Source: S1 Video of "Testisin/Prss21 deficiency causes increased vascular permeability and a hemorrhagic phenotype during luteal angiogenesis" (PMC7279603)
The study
The authors ask whether testisin, a serine protease held on the cell surface by a GPI anchor, has a function in angiogenesis. They use knockout mice and cultured human microvascular endothelial cells in which testisin is silenced with siRNA.

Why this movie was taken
It is a time course of the endothelial tubule formation assay. HMEC-1 cells (an immortalized human dermal microvascular endothelial line) were transfected with siRNA and, 72 h later, seeded on solidified Matrigel (75,000 cells per well, 24-well plate) and left about 10 min to settle. Two panels side by side: by the order in the caption, left should be the non-targeting control siRNA (siNC) and right the testisin siRNA siTs67; the frames seen carry no labels. Phase contrast, no fluorescent marker. Wells were imaged automatically every 20 min at 37°C for up to 24 h; the exact span of this movie is not stated. Related still images were taken at 4x; no scale bar or clock is visible.

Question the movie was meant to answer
How do the cells move and arrange themselves on Matrigel over time, and does this differ between the control and testisin siRNA wells?

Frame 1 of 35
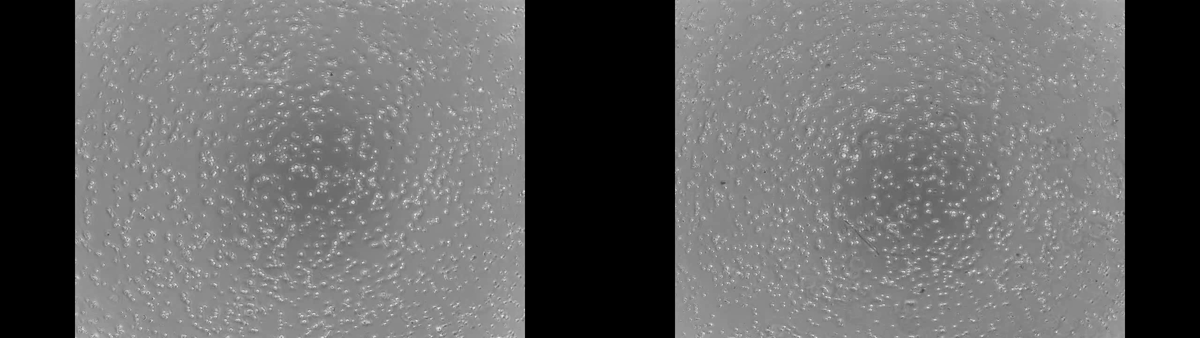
The human microvascular endothelial cells in both wells have just landed on Matrigel, a basement membrane gel rich in laminin and collagen IV, and have not yet begun to organise. They are still rounded and refractile, lying singly or in small clumps with no cords between them, as expected of suspended cells whose adhesions and actin cytoskeleton have yet to flatten them. The concentric, streaked look away from the well centre is probably optical, so I would not read it as cell alignment.

In other work on this assay, endothelial cells grip the gel through integrins, pull on it with actomyosin, extend protrusions and move toward neighbours along the strained matrix. VE-cadherin contacts then join them into cords enclosing empty meshes. This happens within hours, mostly by rearrangement rather than division, and the network later coarsens or collapses.

Testisin, a serine protease tethered to the outer membrane, could influence matrix, receptors or junctions at the cell surface. The experiment asks whether silencing it alters attachment, migration, cord joining or cord stability. The presumed control and testisin-siRNA wells start at broadly similar density and equally unorganised, so a gross seeding difference is unlikely to explain later divergence, though knockdown itself cannot be seen here.

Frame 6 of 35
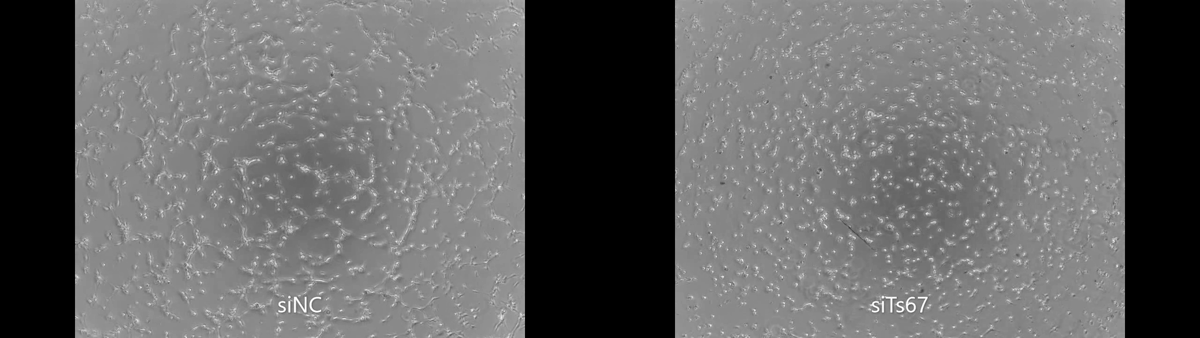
The control cells have begun building a network while the testisin-silenced cells have not, and the on-screen labels now confirm which well is which (siNC and siTs67). In the siNC well, many rounded cells elongate, send thin processes to neighbours and line up into short branched cords. Cells gather into these cords and leave bare gel between them, including one nearly ringed gap below the well centre, so the first meshes come from rearrangement of existing cells. Integrin grip, actomyosin pulling and new cell–cell junctions probably drive this, though none is visible here.

The siTs67 cells remain mostly round, separate and evenly scattered at much their starting density. Gross cell loss therefore does not explain the difference, which appears before cords exist and points to an early step: spreading, protrusion or directed migration. Testisin might act on adhesion or matrix at the cell surface, but a simple delay, poorer cell health or an siRNA off-target effect would look the same so far.

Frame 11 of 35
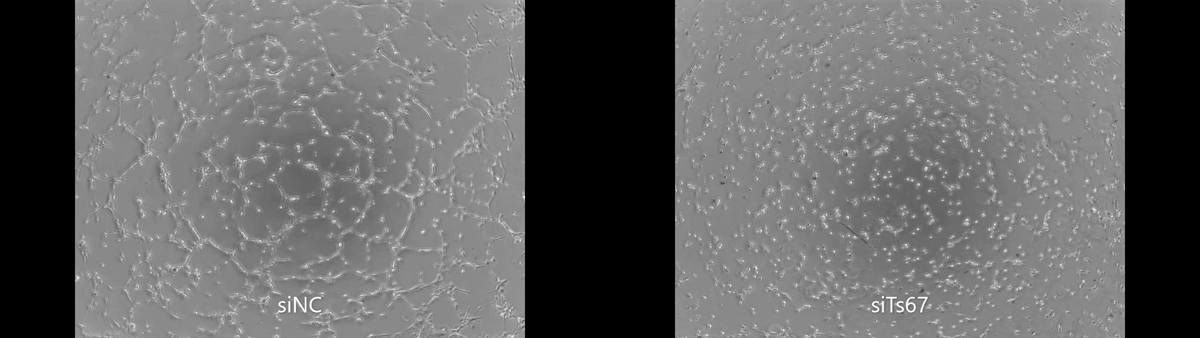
The control cells have gone from short cord fragments to a connected network. Neighbouring fragments first link end to end, then their joined cords smooth and partly straighten between three-way branch points, closing polygonal meshes around the well centre. Stray cells join the walls as the gel inside clears, though some meshes still hold single cells or have gaps. The straightening suggests that the cords are under tension, probably from actomyosin pulling on the gel and through cell–cell junctions, with strained matrix guiding cells across the gaps.

The testisin-silenced cells have changed far less: many are now in small clumps or short chains, but no continuous cords or closed meshes appear. They can therefore move or extend enough to meet neighbours, so motility is not abolished. The block looks more like weak elongation, traction or stable joining, possibly through altered cell-surface proteolysis. The slow clumping still allows a delay, and poor health or off-target effects remain open.

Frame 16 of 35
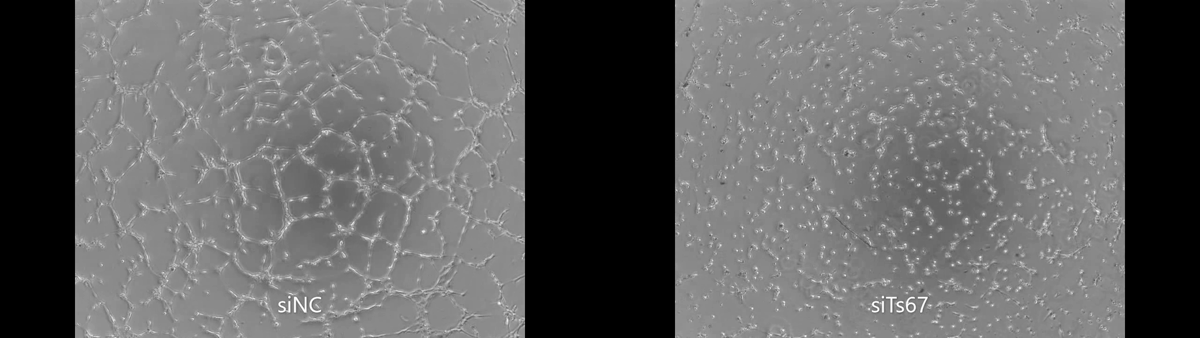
The control network is now maturing by remodelling its own cords as well as adding new ones. Cells still join loose ends, so the cords above the well centre link into larger polygons, few single cells remain inside the central meshes, and the number of separate pieces falls by about a quarter. The nearly round central mesh loses its lower wall: that cord parts on one side and is left as a short blind spur, while its side wall joins the node below and pulls into a long, straight cord. One mesh thus merges with its neighbour while others close, so the net change is still assembly and one lost wall does not show coarsening. Tension probably selects which links survive, with weakly joined cords letting go and well-anchored ones thickening as cells gather along them.

Most testisin-silenced cells barely change, remaining as rounded singles, clumps and short chains around the well centre. Only toward the well edge do a few chains lengthen into unlinked cords several cells long, a stage that controls reached across the field ten frames earlier. A brief delay of the whole well is therefore unlikely. A long delay, poor health or an off-target effect remains possible.

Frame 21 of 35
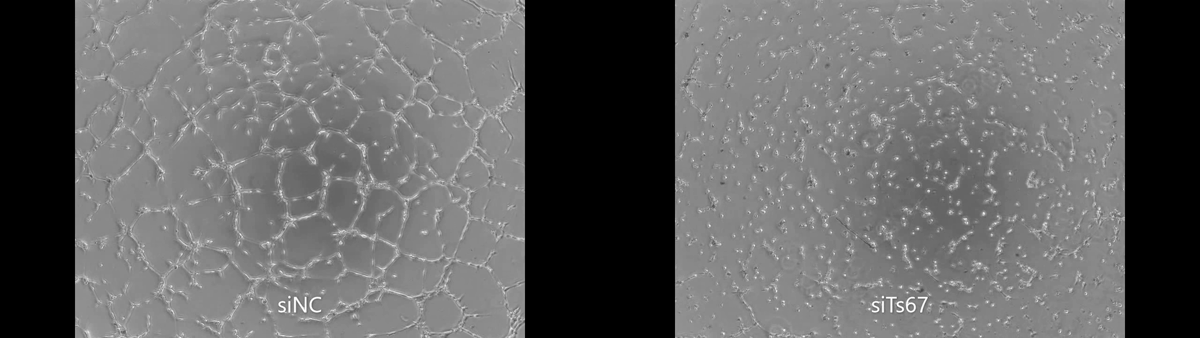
The control cells are now repairing and filling in their network. Blind cords extend across bare gel and join the walls opposite. Near the well centre, one spur first meets the cord descending from the node across from it, and their junction becomes a continuous wall. The spur above then reaches the same cord by a thin bridge, while a loose cord below extends back toward the central stem and nearly closes the next mesh. The cord tips probably probe along strained matrix, with cell–cell junctions securing contact before more cells move in. Some walls to the left thin or part meanwhile, so cells are probably being redistributed. Opening and reclosure of meshes thus coexist, with closure dominant.

Most testisin-silenced cells are still scattered singles, clumps and short chains. Near the well edge, however, one loose row of cells draws out into a smooth cord about as long as one side of a control mesh, so some cells can elongate, pull and join, though this cord borders no mesh. If each frame is one 20-minute scan, nearly 7 hours have passed, so the field-wide failure is sustained, though its cause remains unresolved.

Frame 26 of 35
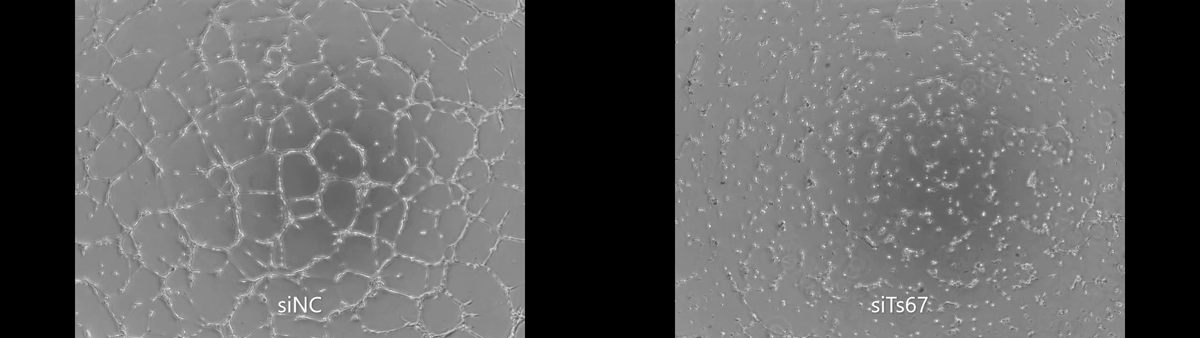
The control cells are now reinforcing some links and giving up others. Near the well centre, the upper spur reaches across to the node opposite by a fine strand and so divides two large meshes. Below it, cells fill the thin bridge until it is a full wall, and they lengthen the faint rung across the neighbouring mesh. The loose arc of the large mesh beneath fuses with the stem at one end, but parts near its other end and leaves a gap. The cord above the crowded right-hand node also separates from it, and the cord below that node thins as cells gather at the junction. Contraction probably pulls cells toward well-anchored nodes and away from weak spans. With the cell supply now mostly in cords, each gain may cost another link, so gains and losses run side by side.

The testisin-silenced cells also join locally. Below the well centre, separate clumps merge into one curved row, and near one side of the well a thin link bridges the upper ends of two neighbouring cords, outlining a mesh that is still open below. Occasional contact thus continues without network-wide organisation, which fits weak traction or joining, although poor health and off-target effects remain possible.

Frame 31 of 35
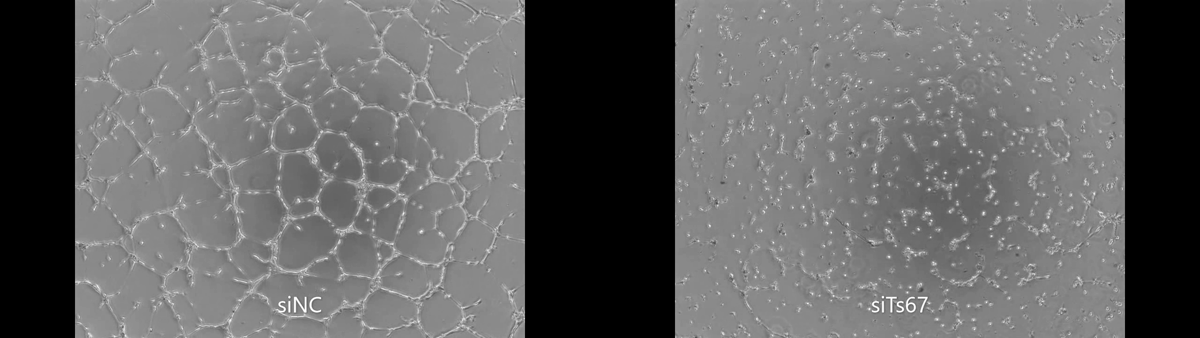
The control cells are rejoining several links they had just lost, so the network is still self-repairing. In the large mesh below the well centre, a spur grows down from the node above, links to the cord end on its outer side and meets the tip of the loose arc, so the wall is restored around a new three-way junction. The crowded node regains its cord above early and its cord below later, and rows of cells extend across the bare gel to its upper right without quite meeting. The rung across the neighbouring mesh becomes continuous, while the bridge below the upper spur lets go of one wall and ends in a rounded tip. Breaks here are thus often temporary. A parted cord probably keeps motile cells at its tip, which can reattach across short gaps and restore tension, seen as the smooth, curved walls.

The testisin-silenced cells remain mostly scattered, but some assemble further. The curved row below the well centre tightens into a smooth cord, and the two bridged cords near one side meet below, making one small, nearly or fully closed mesh. This local activity argues against wholesale death and keeps a long delay or partial knockdown possible, though no network has formed.

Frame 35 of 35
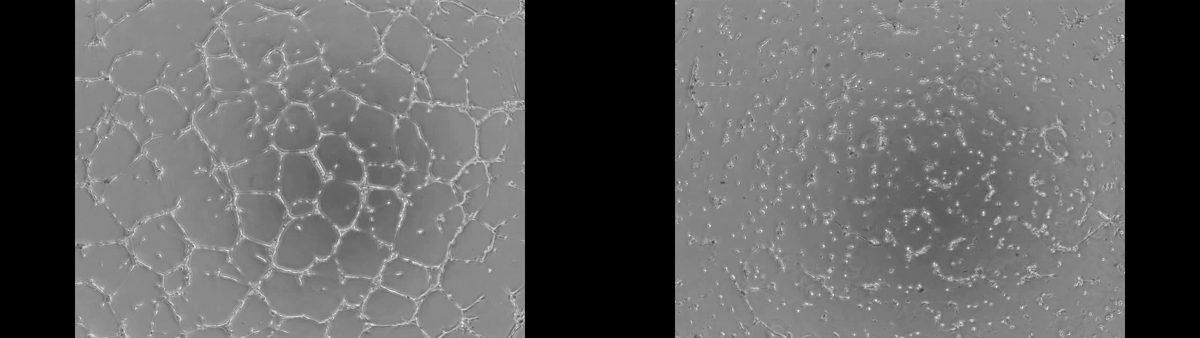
The control cells are holding an established network in place while still adjusting individual links. Most central polygons and main branch points persist from frame 31. The fine strand below the upper spur fills with cells until it is one of the thickest walls, while the wall on the other side of the same mesh stays thin and beaded. The detached bridge rejoins its wall and the rows to the upper right meet, but a short diagonal link beside the crowded node dwindles to isolated cells. Cell pulling and gel resistance are probably near balance, with cells still shifting along cords. The network has not collapsed as it often does late in this assay.

The testisin-silenced cells keep regrouping without gaining a network. Below the well centre, the curved cord holds its shape and a ragged clump beside it stretches into a short oblique cord, so some cells can still elongate and pull on neighbours. The one small mesh opens again as its outer wall parts, so closure here is not stable, and the branched chain near the well edge gains no reach.

If each frame is one scan, about 11 hours have passed. Silencing with this siRNA goes with failed cord assembly from the outset. A companion movie with a second testisin siRNA (siTs94) also shows no network, which makes a sequence-specific off-target effect less likely, but it uses the same control recording, and without rescue neither movie can separate adhesion, junction and health effects.

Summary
Human microvascular endothelial cells on Matrigel build a network by moving, elongating and joining. Times assume one frame per 20-minute scan. At the start, both wells hold rounded, scattered cells at similar density. By frame 6 (about 1.7 h), the control cells extend processes and align into short cords. By frame 11 (3.3 h) these cords link into meshes, and by frame 21 (6.7 h) a network spans the field. The cells then remodel it: several links part in frames 23–26 (7.3–8.3 h) and most of those followed rejoin by frame 31 (10 h), while the network persists to frame 35 (11.3 h). The control cells go from about 420 separate pieces to about 90; the siTs67 cells only from about 420 to about 300.

Integrin grip, actomyosin traction on the gel and cell–cell junctions probably drive this. In other work, endothelial cells visibly pull Matrigel in beneath forming networks, and on synthetic fibres they need myosin activity to form them (PMC6327038); this movie shows only the possible outcome. The siTs67 cells form clumps and short chains, with a few longer cords near the well edge from about frames 16–21, but no connected network. Their cells remain numerous: bright cell bodies fall by about a fifth, to which clumping may contribute, so gross loss does not explain the failure.

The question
The movie clearly answers how the cells arrange themselves, and the two wells differ. The control cells align (frame 6), connect (frame 11) and maintain a remodelling network (frames 21–35). The siTs67 cells stay mostly scattered from frame 6 to frame 35, despite similar seeding in frame 1. Because the difference is present as the first cords form, it reflects failed assembly rather than collapse of a finished network.

It answers only partly why. This movie has one well per siRNA, without rescue, knockdown or viability data. In the companion movie a second siRNA (siTs94) also gives no network, which makes an off-target effect less likely, but its control panel is the same recording, so both comparisons rest on one control well. Slow or defective adhesion, traction, junctions and poor health remain possible. Migration speed cannot be judged reliably at this sampling.

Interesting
1. Control cords part (frames 23–26) and later rejoin (frames 28–31). Loose ends may keep motile cells that find nearby cords. The rejoining is fairly certain; the mechanism is a guess. Cutting single cords by laser, with and without a myosin inhibitor, would test tension and repair.

2. Near the control well centre, a fine strand that crosses a gap by frame 24 stays thin until about frame 31, then fills into one of the thickest walls by frame 35. A strand may first act as a track or a line of strained matrix that cells later follow. The thickening is clear; the cause is a guess from one example. Tracking labelled cells, with beads in the gel to measure strain, would test this.

3. The siTs67 cells make one small ring near the side of the well that nearly or fully closes around frames 30–31, but its outer wall parts by frames 32–33. Some cells may retain enough traction and joining ability to assemble locally, perhaps through incomplete knockdown, without keeping the links. The opening is clear; whether the ring ever fully closed is uncertain. Single-cell testisin staining and siRNA-resistant wild-type or protease-dead testisin would test this.

